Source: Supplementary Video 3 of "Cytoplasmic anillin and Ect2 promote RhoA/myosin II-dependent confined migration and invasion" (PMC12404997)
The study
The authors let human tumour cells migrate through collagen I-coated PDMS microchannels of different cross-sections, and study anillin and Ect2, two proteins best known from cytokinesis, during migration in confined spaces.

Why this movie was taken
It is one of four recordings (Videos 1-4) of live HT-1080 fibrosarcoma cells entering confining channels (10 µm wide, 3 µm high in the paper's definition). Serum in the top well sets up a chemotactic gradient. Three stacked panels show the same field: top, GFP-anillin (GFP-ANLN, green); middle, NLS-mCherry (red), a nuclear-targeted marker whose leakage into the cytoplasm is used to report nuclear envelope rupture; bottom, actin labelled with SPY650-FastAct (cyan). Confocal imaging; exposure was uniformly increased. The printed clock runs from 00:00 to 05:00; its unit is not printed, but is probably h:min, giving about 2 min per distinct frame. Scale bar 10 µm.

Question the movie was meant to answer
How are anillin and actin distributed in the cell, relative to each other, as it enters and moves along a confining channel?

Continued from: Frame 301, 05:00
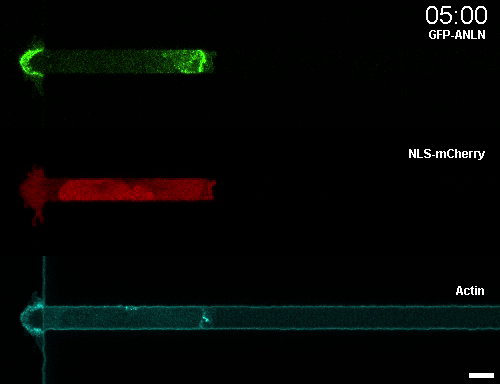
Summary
A confined cell advances when front extension and rear contraction work together while the nucleus deforms. This fibrosarcoma cell extended its front from 00:00 to about 00:40 and squeezed its nucleus past the mouth by 00:44, while its rear cap stayed outside. Anillin began largely in the nucleus, with a second pool on the actin-rich rear cortex. The nucleus probably ruptured at its leading end at 00:22–00:24, blebbed there by 00:28, began to reseal by about 00:46–00:54, and NLS-mCherry later showed repeated loss and recovery of retention.

From 00:44 the front stalled, then collapsed. By 01:06–01:18 anillin and actin had built a second contracted cortex there, and the nucleus slipped slightly backward. The cell then stayed braced between two such ends, probably under opposing tension, with further slow retraction. Nuclear anillin roughly halved between 00:44 and 03:00, then halved again by 03:40 during a long leak that began at 03:02, as forward cortical anillin thickened. NLS-mCherry retention began returning at about 04:24 and was partial by 04:56, but nuclear anillin did not recover. The cell ended stalled at 05:00.

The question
The movie answers this partly. During entry, anillin occupies the nucleus and the rear cortex, where it follows the actin crescent; the advancing front has little of either (00:00–00:24). Anillin also faintly lines the actin-bundled waist by 00:36. Once the front retracts, anillin and actin form a cup there too, matching closely at 01:28 and 02:04. The match is incomplete: forward anillin patches lack matching actin at 02:24 and 03:40, and actin foci cover only part of the anillin band at 05:00. Anillin thus marks retracting or restrained ends. Sustained migration of a fully entered cell is not shown, and this is one cell.

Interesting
1. The former front becomes rear-like: after 01:06 it gains an anillin–actin cortex and the nucleus slips back. Two competing rears could explain the stall. In the study's Video 1, a similar front cap forms as another cell shortens and disperses as it advances again, so this state can be reversible. The pattern is clear, its mechanism uncertain. Local optogenetic RhoA inhibition or laser ablation of one end should restore movement if tension is balanced.

2. The nucleus leaks repeatedly at its leading end, often with a bud changing shape beforehand or at the same time. A weakly repaired site could keep failing. I am fairly confident of the cycles, less so of a single site. Imaging cGAS, BAF and lamin C, which gather at rupture sites (PMC9617480), would locate each rupture.

3. Nuclear anillin stays low at 05:00 although NLS-mCherry is partly retained again, while forward cortical anillin remains. Released anillin may be held at the cortex, making contractility outlast rupture. I am moderately sure of release, because the cortex gains while the nucleus loses, but bleaching and slow import are partial alternatives. Photoconverting nuclear anillin before rupture would trace it, and an import-defective mutant would test the role of nuclear storage.

